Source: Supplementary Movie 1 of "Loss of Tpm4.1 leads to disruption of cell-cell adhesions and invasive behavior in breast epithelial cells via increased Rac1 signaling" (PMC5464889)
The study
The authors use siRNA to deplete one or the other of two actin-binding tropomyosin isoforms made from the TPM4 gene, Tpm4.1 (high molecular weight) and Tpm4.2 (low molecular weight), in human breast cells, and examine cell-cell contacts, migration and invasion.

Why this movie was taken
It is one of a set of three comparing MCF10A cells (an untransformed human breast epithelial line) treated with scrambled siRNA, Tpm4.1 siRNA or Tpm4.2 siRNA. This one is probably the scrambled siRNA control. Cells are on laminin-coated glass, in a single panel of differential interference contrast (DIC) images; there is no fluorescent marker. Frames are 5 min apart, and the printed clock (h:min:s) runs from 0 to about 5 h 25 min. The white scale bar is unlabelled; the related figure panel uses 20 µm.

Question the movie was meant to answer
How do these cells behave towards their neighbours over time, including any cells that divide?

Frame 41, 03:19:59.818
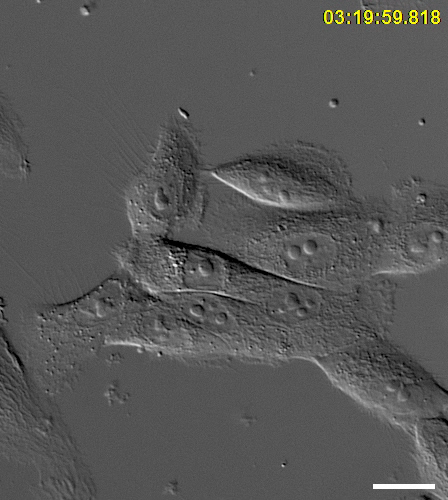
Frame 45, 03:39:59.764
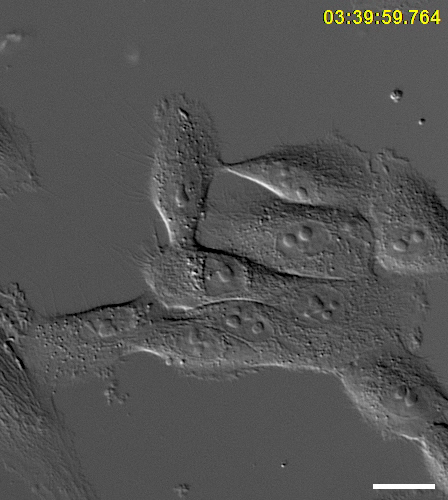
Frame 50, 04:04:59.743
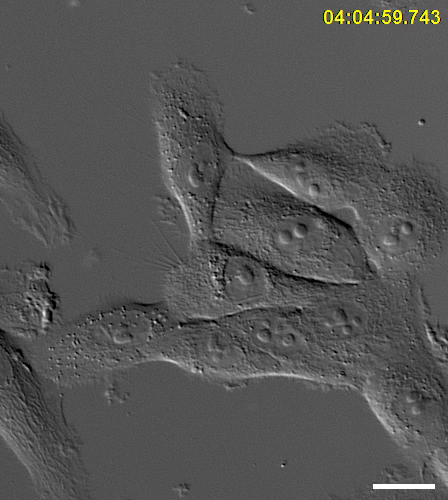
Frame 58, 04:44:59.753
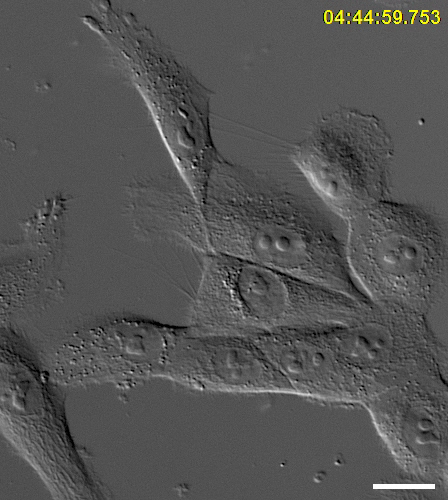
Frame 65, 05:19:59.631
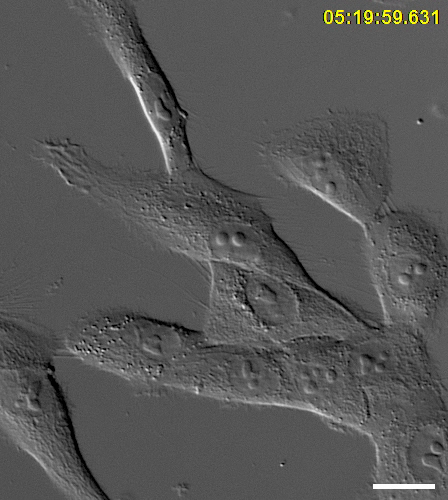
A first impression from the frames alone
Two neighbours slide about two cell-nucleus lengths or more past each other along a border that stays closed. Seen: at 3:20 the right-hand cell's nucleus lies well to one side of the thick cell's nucleus, and by 5:25 it has passed to the other side. The two nuclei move in opposite directions, with a relative shift of roughly 40-45 um if the bar is 20 um. No lasting gap opens along their shared edge, while other contacts in the same period stretch, leave fibres and snap. Established: cadherin junctions can remodel and slip under shear. Inference: this border may use a different, slippery mode of adhesion, perhaps with overlapping lamellae, while point-like tail contacts hold until they fail. How slipping and snapping contacts differ is relevant to a study of tropomyosins at cell-cell contacts.

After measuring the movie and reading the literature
Neighbouring cells' nuclei pass along a closed border
In one control culture of breast epithelial cells, the nuclei of one pair of touching cells pass each other by about 45 micrometres with no visible gap, partly because the cells slip past each other and largely because one nucleus moves forward inside a cell whose tail stays put.

In this control movie of MCF10A cells, a thick cell and the cell to its right lie side by side in a loose colony. The first reader saw their nuclei pass along a border that stays closed and suggested a slippery kind of adhesion. The evidence is one cell pair in one movie. Whether a junction, rather than overlap, holds this border cannot be tested in DIC.

The passing is real. Tracking gives a relative nuclear shift of 45 µm in 2 h 5 min, if the bar is 20 µm as in Fig 3B.

The closed border needs qualifying. In frames 35-40 the left half of the thick cell's upper edge faces almost bare glass. A thin lamella from the right-hand cell covers it in frames 41-46, and cell-like texture follows by frames 47-49. Part of the border was being made as the event began. After frame 47 no gap is seen.

Nuclear shift is not border slip. With nuclei masked, texture beside the border shears by up to 27 µm, but the two sides sample different stretches. In a common window over the right-hand cell's tail the slip is 7-8 µm, and only about 4 µm in steps where both sides could be tracked. Meanwhile the right-hand nucleus moves about 38 µm away from its own tail, which stays with the thick cell's tail. Much of the late passing is a cell elongating and carrying its nucleus forward; the early part is the thick cell riding with the lower cells.

This border still stands out: 1 of 6 measured in two movies exceeds 11 px (45 px here; a fake border gave 8), but nuclei were not masked in that comparison, and masked slip is only about twice the largest control. Nor is the nuclear shift unique: the right-hand and upper cells' nuclei shift 39 µm, though that contact opens. No clear repeat appears in 0 of 2 other movies; one was judged by eye only.

A special adhesion mode is not shown. EGF, present in the culture medium, makes epithelial borders dynamic, with overlapping lamellae, in another line. No link to tropomyosin can be drawn.

The paper does not report the event: Fig 3B shows this field but stops at 210 min, and the text says attachments are stable. The nearest opened paper models cells walking past each other on stripes and cites mammary cases. What is left is one modest case along a lasting border. E-cadherin with z-sections and cortical marks would settle how much is true slip.

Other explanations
1. Overlap without a junction. For: a thin lamella arrives against a thick edge in frames 41-46, and late frames show doubled lines beside the border. Against: the border otherwise reads as one continuous line. Not excluded; about 35%, and it can coexist with the best explanation.
2. A special slippery adhesion mode at this border. For: 45 px against 0-11 px at five other borders and 8 px at a fake one. Against: 1 border only, nuclei included in that figure, masked slip of 13-25 px in the common window, co-anchored tails, no marker; about 5%.
3. Pure nuclear migration with no border slip. For: 38 µm nucleus-to-tip change; only about 4 µm slip where both sides are tracked in a common window. Against: the thick side moves about 57 px outside its nucleus while the right-hand side does not follow; about 15%.
4. Stage drift or tracking error. Against: opposite directions, forward and backward agreement, landmarks visible by eye; under 2%.
5. The border opens and reseals between frames. Not excluded at 5-min sampling; about 5%.

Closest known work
Nearest opened: PMC5161303, a model of colliding cells that reproduces 'walk-past' and cites Milano et al. 2016 on MCF-10A and MDA-MB-231 cells, where more E-cadherin lowers the odds of walk-past. Same: mammary cells passing after contact. Differs: narrow stripes, collisions, separation after passing. Left as new: one case on open laminin, in a colony, along a border that lasts.
PMC4850354 (Milano et al.; tried in a check, not in the open collection, known only through the above).
PMC7140442 (opened): EGF turns stable IAR-20 borders into dynamic overlapping lamellae with punctate junctions. Same: possible mechanism. Differs: another epithelial line; long-range slip not described in the passages read.
PMC5703647 (opened): neighbour exchange through junction-length fluctuations in fly epithelium. Same: contacts remodel in an intact tissue. Differs: change of junction length, not shear along one border.
PMC5569970 (opened): MCF10A junctions and motility after GRAF1 loss; the passages read do not describe slip.
PMC5862898 (abstract only): 4T1 cells linked by tethers; resembles the stretching contacts, not the slip.

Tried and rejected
Tracking debris as drift markers failed (correlations mostly under 0.2, or window off frame); background patches were used instead. A first shear measurement gave about 104 px; rejected because windows lay on the nuclei, and repeated with them masked. The control-border comparison was not repeated with nuclei masked, so its 45 px overstates slip. The stricter tail test came out against a large slip. The texture map of a check was saturated inside cells and used only to locate the bare patch. Mean frame difference showed no repeated frames. Low-correlation tracks (lower-left nucleus, minimum 0.47) are used only for direction. Two recalled papers could not be opened.

